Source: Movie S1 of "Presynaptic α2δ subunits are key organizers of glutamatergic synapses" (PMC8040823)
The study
The authors remove the three brain α2δ isoforms from cultured hippocampal neurons (α2δ-2/-3 double-knockout mice plus shRNA against α2δ-1) and examine synapses.

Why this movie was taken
It is the control recording, from double-heterozygous neurons (α2δ-2+/du, α2δ-3+/-). Neurons express synGCaMP6f, a calcium indicator coupled to synaptophysin (brighter when calcium rises), shown in grey; axonal varicosities are taken as putative presynaptic boutons. Three panels, left to right: field stimulation triggering 1, 3 or 10 action potentials (AP) at 50 Hz. Acquired at 50 frames per second, 60x objective, 0.215 µm pixels; no scale bar. Labels give playback speed (1x, and 0.25x in a later part, where the clock is again at a low value) and 'stimulation at time 1:00', apparently 1 s on the printed clock.

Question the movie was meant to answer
What, if anything, happens to fluorescence at varicosities around stimulation, and does it differ between panels?

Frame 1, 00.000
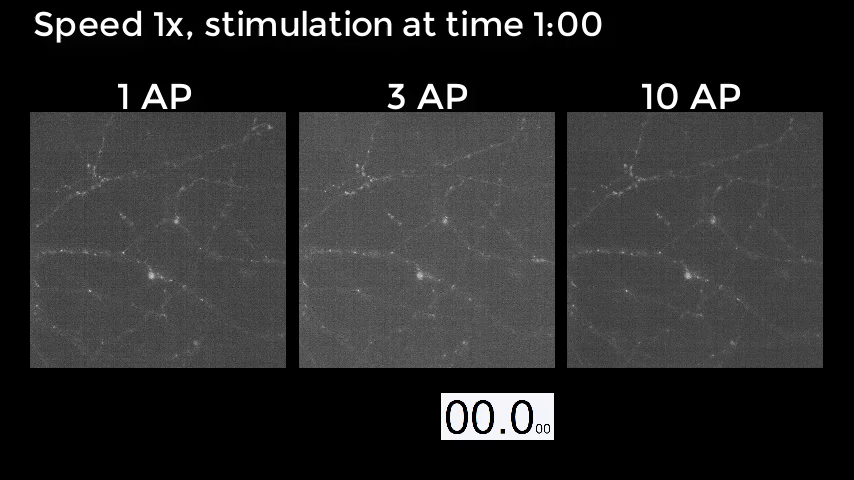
These are axons of cultured hippocampal neurons, threading across the dish and swelling at intervals into varicosities, the putative presynaptic boutons. Normally an action potential sweeping along such an axon opens voltage-gated calcium channels, mostly Cav2 types, and calcium enters each bouton within a millisecond or so, triggering vesicle fusion before buffers and pumps clear it. α2δ subunits help deliver these channels to the presynaptic membrane. These double-heterozygous neurons retain α2δ-1 and one functional copy each of α2δ-2 and α2δ-3, so they set the reference for how well boutons admit calcium after 1, 3 or 10 spikes. Synaptophysin carries GCaMP6f on synaptic vesicles, so the indicator reports mainly from vesicle-rich sites.

The axons are now at rest, one second before the stimulus. The same branching pattern recurs in all three panels, so the same boutons are apparently being tested with each train. Varicosities show as faint beads along dim axon shafts, with a few brighter swellings, probably larger vesicle clusters or indicator-rich structures. That resting brightness reflects indicator quantity as well as calcium, so bright beads need not be active. The slightly paler background in the 3 AP panel spans cell-free areas too, so it is not evidence of higher calcium; each bouton must be judged against its own baseline.

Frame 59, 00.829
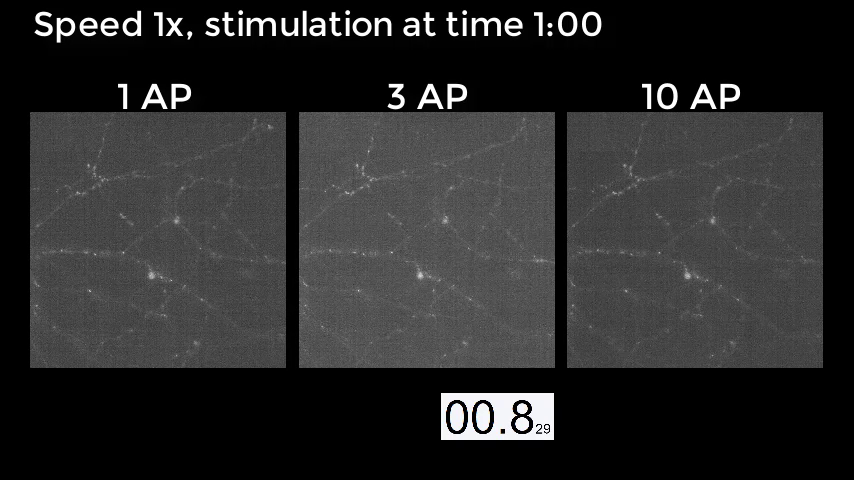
The boutons stay at resting calcium through most of the second before the stimulus. In all three panels, the same varicosities hold their brightness along the same branches at clock 00.829, and the faint beads waver only as much as noise would make them. No axon lights up along its length, as it should if a spontaneous spike swept through its boutons.

At rest, voltage-gated channels are almost all closed, while pumps and exchangers in the membrane balance the small calcium leak, so synGCaMP6f stays mostly calcium-free and dim. The quiet suggests little spontaneous firing; recordings like this often include blockers of glutamate receptors to prevent network activity, though nothing here shows whether they were used. A weak single-spike signal in a dim bouton could still be lost in the noise. The steady baseline means that a rise shared by many boutons just after 1 s could reasonably be attributed to the stimulus.

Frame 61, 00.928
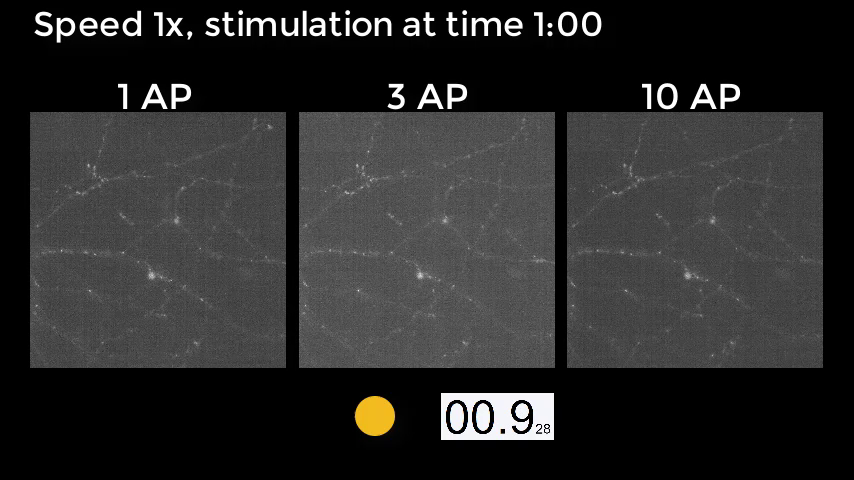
The boutons are still at resting calcium at clock 00.928, although a disc, apparently the stimulus marker, has now come on. In all three panels the same varicosities keep their brightness, and the faint beads vary no more than they did between earlier frames. No wave of brightening runs along any axon, even in the 10 AP panel.

The marker precedes the stated 1 s by about 70 ms, so the likeliest reading is that the axons have not yet been driven to fire. If the first spike had only just occurred, its calcium could still be hidden. Channels open and close within a couple of milliseconds, but GCaMP6f generally takes tens of milliseconds to brighten fully. The trains also differ in length: at 50 Hz, three spikes span 40 ms and ten span 180 ms, so any extra calcium from the longest train would build up over several frames. The lack of a response here therefore says nothing yet about channel function.

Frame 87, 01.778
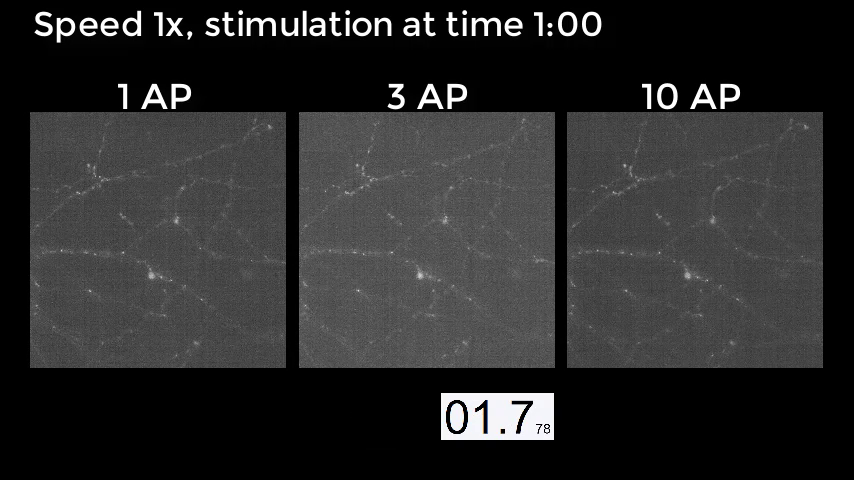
The boutons have fired, admitted calcium and cleared most of it. The first rise appears at clock 00.979 in the 3 AP and 10 AP panels, and by 01.053 varicosities along nearly every branch in the 10 AP panel flare together, including some barely visible at rest. Averaged over the same beads, brightness above background rises by about 120% after 10 AP, 30% after 3 AP and 20% after 1 AP. The 1 AP rise is hard to see in single beads but is far above the fluctuation of the average, so one spike does admit detectable calcium. Such synchrony fits spikes invading these axons and opening presynaptic calcium channels, with calcium adding up over a train. The largest swelling brightens in none of the panels, even after 10 AP, so it is probably not an ordinary responding bouton.

The 10 AP signal falls from 01.078, is near half by 01.179, is faint by 01.354 and keeps about 5% of its peak at 01.778. Buffers, pumps and exchangers probably lower calcium, while the indicator stretches the decay: in other cultured neurons synGCaMP6f decays over about 280 ms even after one spike (PMC6477507). The 10 AP rise is complete within two pictures, less than the 180 ms that ten spikes at 50 Hz should take. Either the clock and picture timing are inexact or late spikes added little.

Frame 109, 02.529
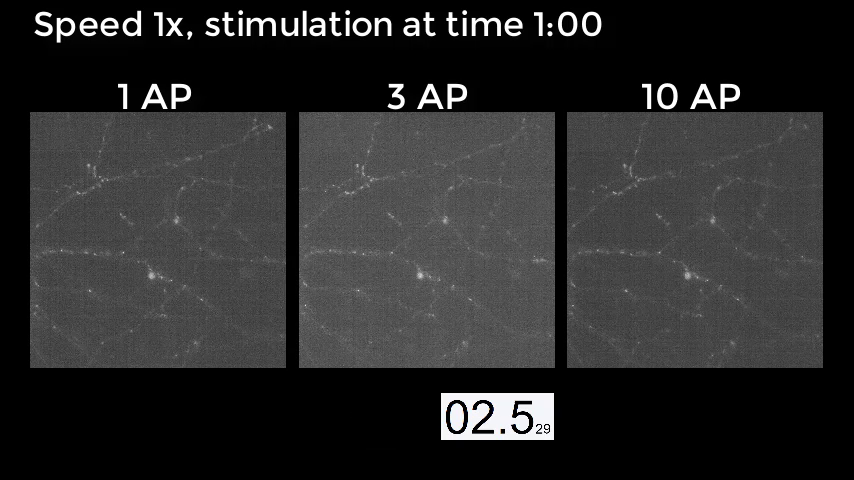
The boutons are almost back at rest, with only a small tail of calcium signal left. From clock 01.778 to 02.529 the varicosities look unchanged from frame to frame in all three panels, and by eye the branches that flared after 10 AP look like those given a single spike. Averaged over the beads, however, about 4% of the 10 AP peak remains early in this interval and about 1% near its end. The 3 AP beads keep about 5% of their smaller peak, and the 1 AP beads show no clear excess.

The evoked calcium load was therefore brief, and even the longest train left no large plateau or second rise. No axon fires again in synchrony, so the stimulus did not set off visible reverberating activity; receptor blockers, used in a published synGCaMP6f protocol (PMC6477507) though not shown to be used here, would help explain that. The fading tail may be residual calcium, of the kind that supports short-term facilitation at many synapses, or slow unbinding from the indicator. The indicator also stays in the same beads, with no obvious dimming, so bleaching or loss of synaptophysin from boutons is unlikely to account for the earlier decay.

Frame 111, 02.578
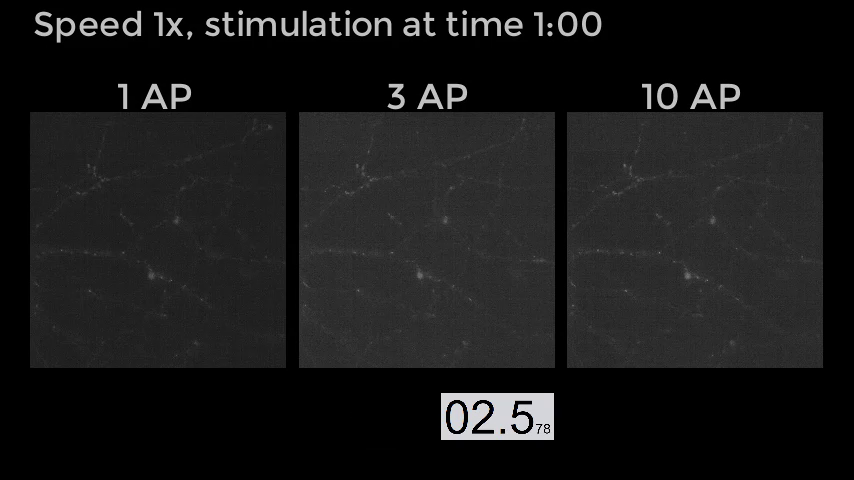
The boutons show no new calcium event and apparently remain at rest as the first playback ends. All three panels darken, the 1 AP panel ahead of the 3 AP and the 3 AP ahead of the 10 AP, and the cell-free background and lettering darken with them, so this is an editing fade and not calcium falling below baseline or loss of indicator. The same varicosities still stand out along the same branches, and no axon brightens against the fade.

The real-time sequence therefore closes about 1.5 s after the spikes, with no late calcium rise visible before the fade. A delayed rise, such as calcium release from internal stores or a rebound burst, could still come later and be missed. What this control has shown is a graded response: strong after 10 AP, modest after 3 AP, and small but measurable in the bouton average after 1 AP. That fits summation of calcium entry, though GCaMP6f's cooperative calcium binding (PMC5138832) probably exaggerates the differences, so brightness should not be read as calcium per spike.

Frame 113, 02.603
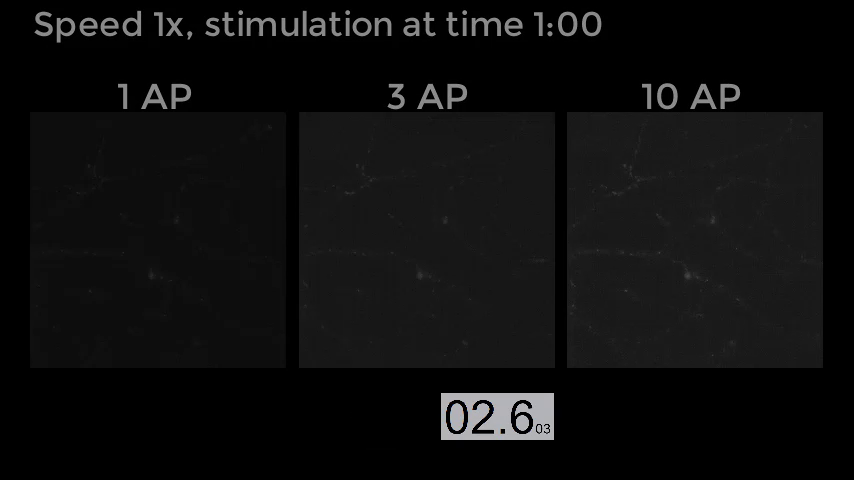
The boutons show no new calcium event, and these last fading frames can no longer report on their physiology. The varicosities lose brightness together with the lettering and clock, so their dimming is not calcium leaving the terminals. Faint beads now survive better in the 10 AP panel than in the 1 AP panel, but this is not evidence for leftover calcium after the longer train: the cell-free background is also darker in the 1 AP panel, and the fade and compression erase the dimmest boutons first. Before the fade, the branches in these two panels looked alike.

Underneath, pumps and exchangers are probably still holding calcium near rest. Any remaining calcium tail was already only about 1% of the 10 AP peak before the fade, too little to explain the difference between panels now.

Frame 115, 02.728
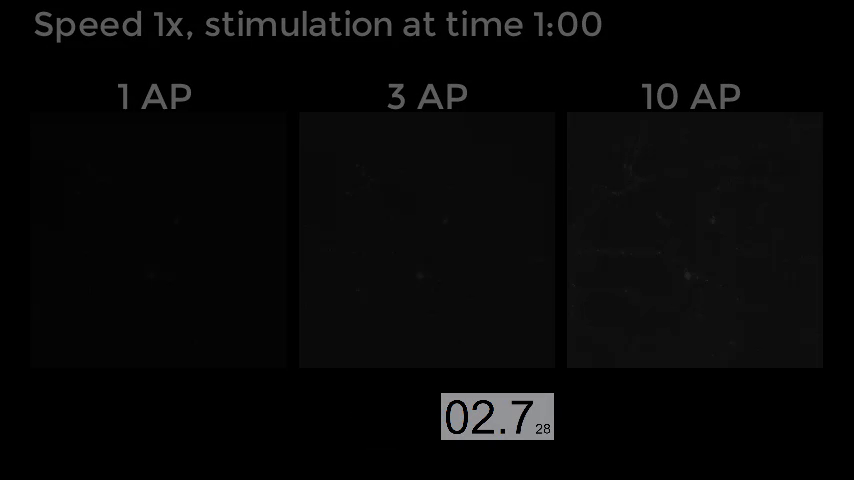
The boutons can barely be read for calcium. The fade is now so deep that most varicosities cannot be followed, and only the largest swellings and a few branches in the 10 AP panel remain clearly visible; only a strong synchronous flare would show, and none does. The order of disappearance, 1 AP first, then 3 AP, then 10 AP, could be mistaken for residual calcium graded with spike number. However, the cell-free background darkens in the same order, and calcium leaving boutons could not do that. This strengthens the view that the panels are fading on staggered schedules.

The evoked calcium had already returned to near baseline about a second earlier, so pumps and exchangers are probably just holding the resting level. Nothing here changes the graded response seen after the stimulus.

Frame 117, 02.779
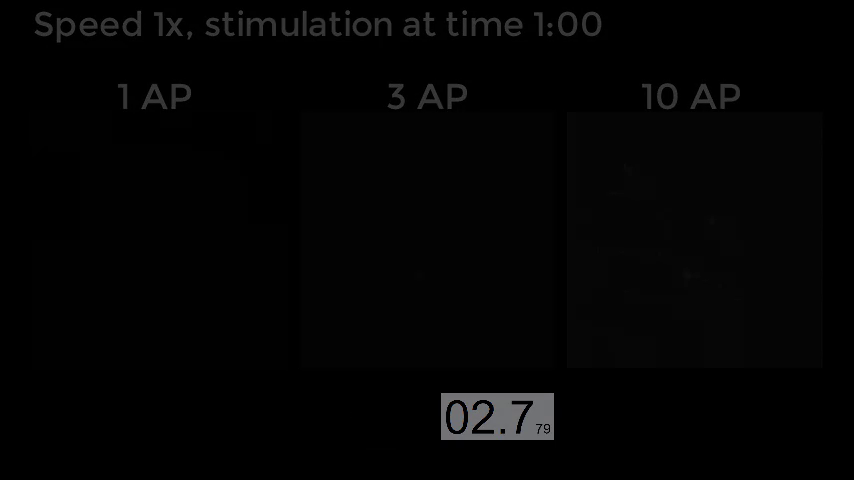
The boutons can no longer be read for calcium. The 1 AP panel shows none, the 3 AP panel at most a trace of its largest swelling, and the 10 AP panel only that swelling and a few faint fragments of branch. These are sites that were already bright at rest, so their survival through the fade reflects resting signal, through abundant indicator, higher resting calcium or both, and not calcium lingering after the longer train. The largest swelling had not brightened after any of the trains.

In frames this dark a small rise in dim boutons would be invisible, and only a strong synchronous flare like the earlier 10 AP response might have shown. Pumps and exchangers are probably still holding calcium near rest, as they appeared to be before the fade.

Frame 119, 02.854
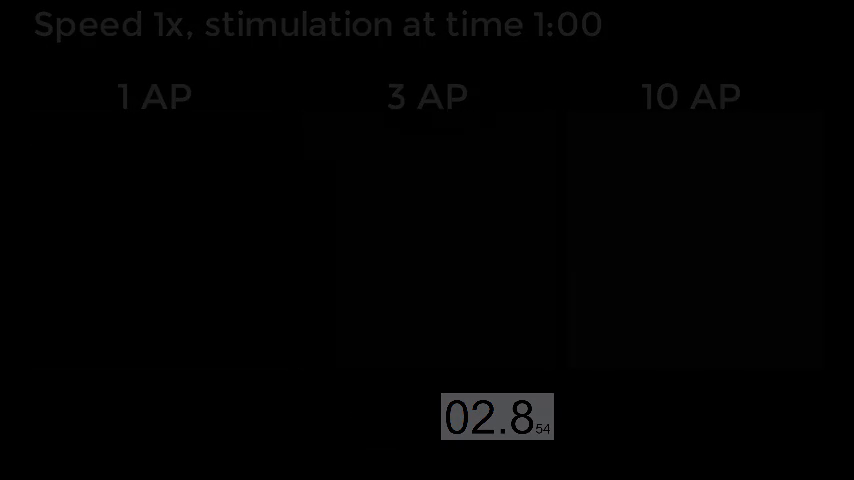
The boutons have now dropped out of view in all three panels, so this interval says nothing about their calcium. The last traces, two or three of the brightest swellings in the 10 AP panel, are barely there at clock 02.829 and gone by 02.854, while the lettering and clock dim with them. Terminals clearing calcium would lose brightness toward their own resting level, and would not vanish along with cell-free background.

The evidence from the real-time playback therefore ends with what was seen before the fade: a brief, synchronous calcium rise that was strong after 10 AP, modest after 3 AP and small but measurable in the average after 1 AP, then a return to near baseline within about a second. The axons are probably still at rest, with pumps and exchangers offsetting the leak, but that is inferred from the earlier frames and not seen here.

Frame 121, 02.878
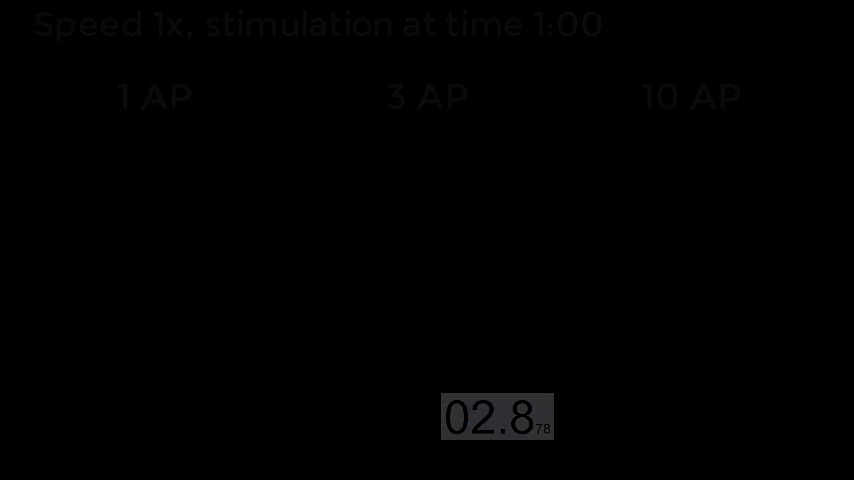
The boutons remain out of view in all three panels from clock 02.854 to 02.878, so nothing can be said about their calcium over these 24 ms. Only the lettering and clock are left, and they too are fading. The blackness is the end of an edit and carries no information about pumps, channels or indicator.

The terminals themselves are probably still at resting calcium, since they had returned to near baseline by about 01.778 and showed no second rise before the fade. The real-time playback leaves the single-spike response small and hard to see in most individual boutons, although it is clear in their average. If the slowed playback shows the same recording, it would add no new trials.

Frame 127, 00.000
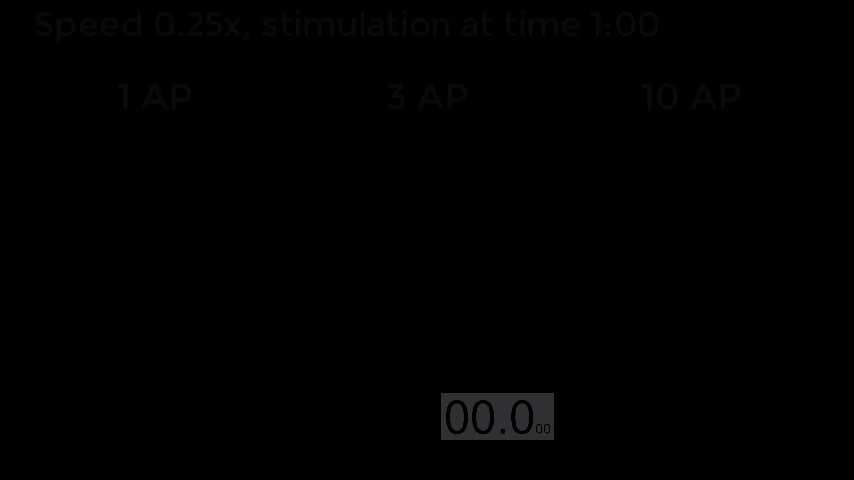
The boutons are still out of view, so this interval shows nothing of their calcium. The first playback runs out near clock 02.978, and the clock then restarts at 00.000 under a 0.25x label before any varicosity reappears. This reset is an edit, so it should not be read as the axons recovering between two stimuli. The terminals are probably about to be shown again in the same resting second before their spikes, though that can only be checked once the branches return.

A slower replay would help separate calcium entry from clearance only if it adds pictures that the real-time playback left out. That playback shows a new picture about every 33 ms, coarser than the 20 ms between spikes, and the 10 AP rise took only two of them. If the same pictures are simply held longer, single spikes in a train still cannot be resolved, and GCaMP6f's own kinetics will blur both phases however slowly they are played.

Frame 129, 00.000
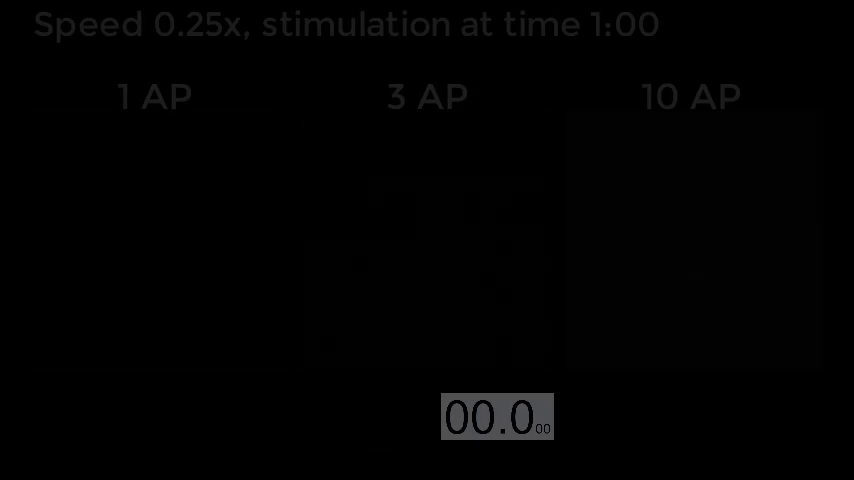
The boutons are still essentially out of view, and the clock holds at 00.000, so no physiological time is shown passing. As the replay fades in, a barely lifted background appears first in the 10 AP panel and then in patches of the 3 AP panel, while the 1 AP panel stays black. At most one trace, perhaps a large swelling, shows in the 10 AP panel. The patchiness is compression and does not mark active terminals.

The order is still useful. The 10 AP panel is again ahead of the other two, but now at the start of the recording, before its stimulus. Calcium left over from ten spikes cannot explain that, which strengthens the earlier view that the order of disappearance came from the editing or display levels. The terminals are probably at rest, with pumps offsetting a small leak, but their baseline can be judged only once the fade is complete.

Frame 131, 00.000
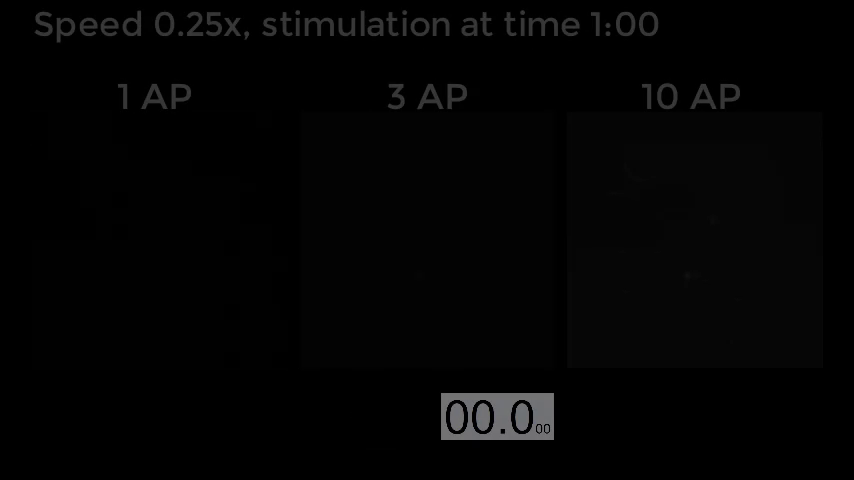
The largest swellings are coming back into view, but the boutons show no calcium event: the clock stays at 00.000, so no physiological time is shown passing while the picture brightens. In the 10 AP panel, the big swelling, a second bright bead and a few branch fragments emerge. The 3 AP panel shows only a trace of the same big swelling, and the 1 AP panel shows no varicosity yet.

The sites returning first are broadly those that vanished last, and here they stand out before any spikes. This supports the view that their prominence is a resting property, probably a large store of synaptophysin-bound indicator or higher resting calcium, and not calcium left by the train. The big swelling also failed to brighten after 10 AP in the first playback, which sets it apart from ordinary boutons. The dimmer boutons, many of which flared strongly after 10 AP, remain hidden, so their baseline cannot yet be judged.

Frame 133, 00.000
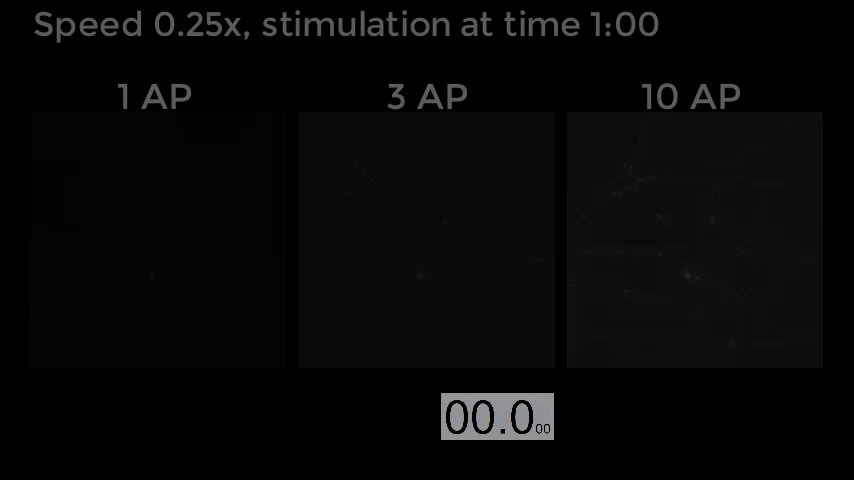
The boutons are coming back into view at rest. The clock still reads 00.000, so the brightening of whole panels, lettering and cell-free background is the fade-in and not calcium entry. In the 10 AP panel, a forked axon and a row of small beads along another branch have re-emerged, so some ordinary varicosities are now visible as well as the largest swellings.

The big swelling and its neighbouring bright bead now appear in matching places in all three panels, including the 1 AP panel. This supports the reading that one set of axons received all three trains, so differences in response should reflect spike number more than differences between cells. It also shows that these two sites stand out before any train, through abundant indicator, higher resting calcium or both. The dim beads in the 1 and 3 AP panels are still too dark to give a baseline.

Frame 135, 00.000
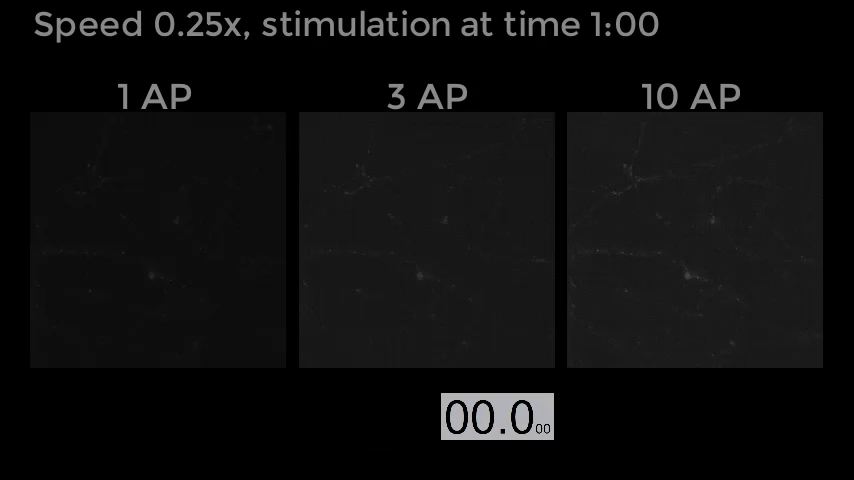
The boutons are still at rest, with the clock at 00.000 while the fade-in lifts lettering and cell-free background along with them. Ordinary varicosities have now returned in all three panels: the forked axon with its cluster of beads and the beaded branch leading toward the big swelling appear in matching places, though faintly in the 1 AP panel. The match across panels now rests on small boutons as well as the two brightest sites, which strengthens the reading that one set of axons received all three trains.

The matching beads also suggest that these vesicle clusters stayed in place between recordings. Individual vesicles can exchange between neighbouring boutons in cultured axons, but clusters usually persist, so synaptophysin probably keeps the indicator at the same release sites. The 10 AP boutons look brightest before any spike, but their background is also brighter, so this does not show higher resting calcium.

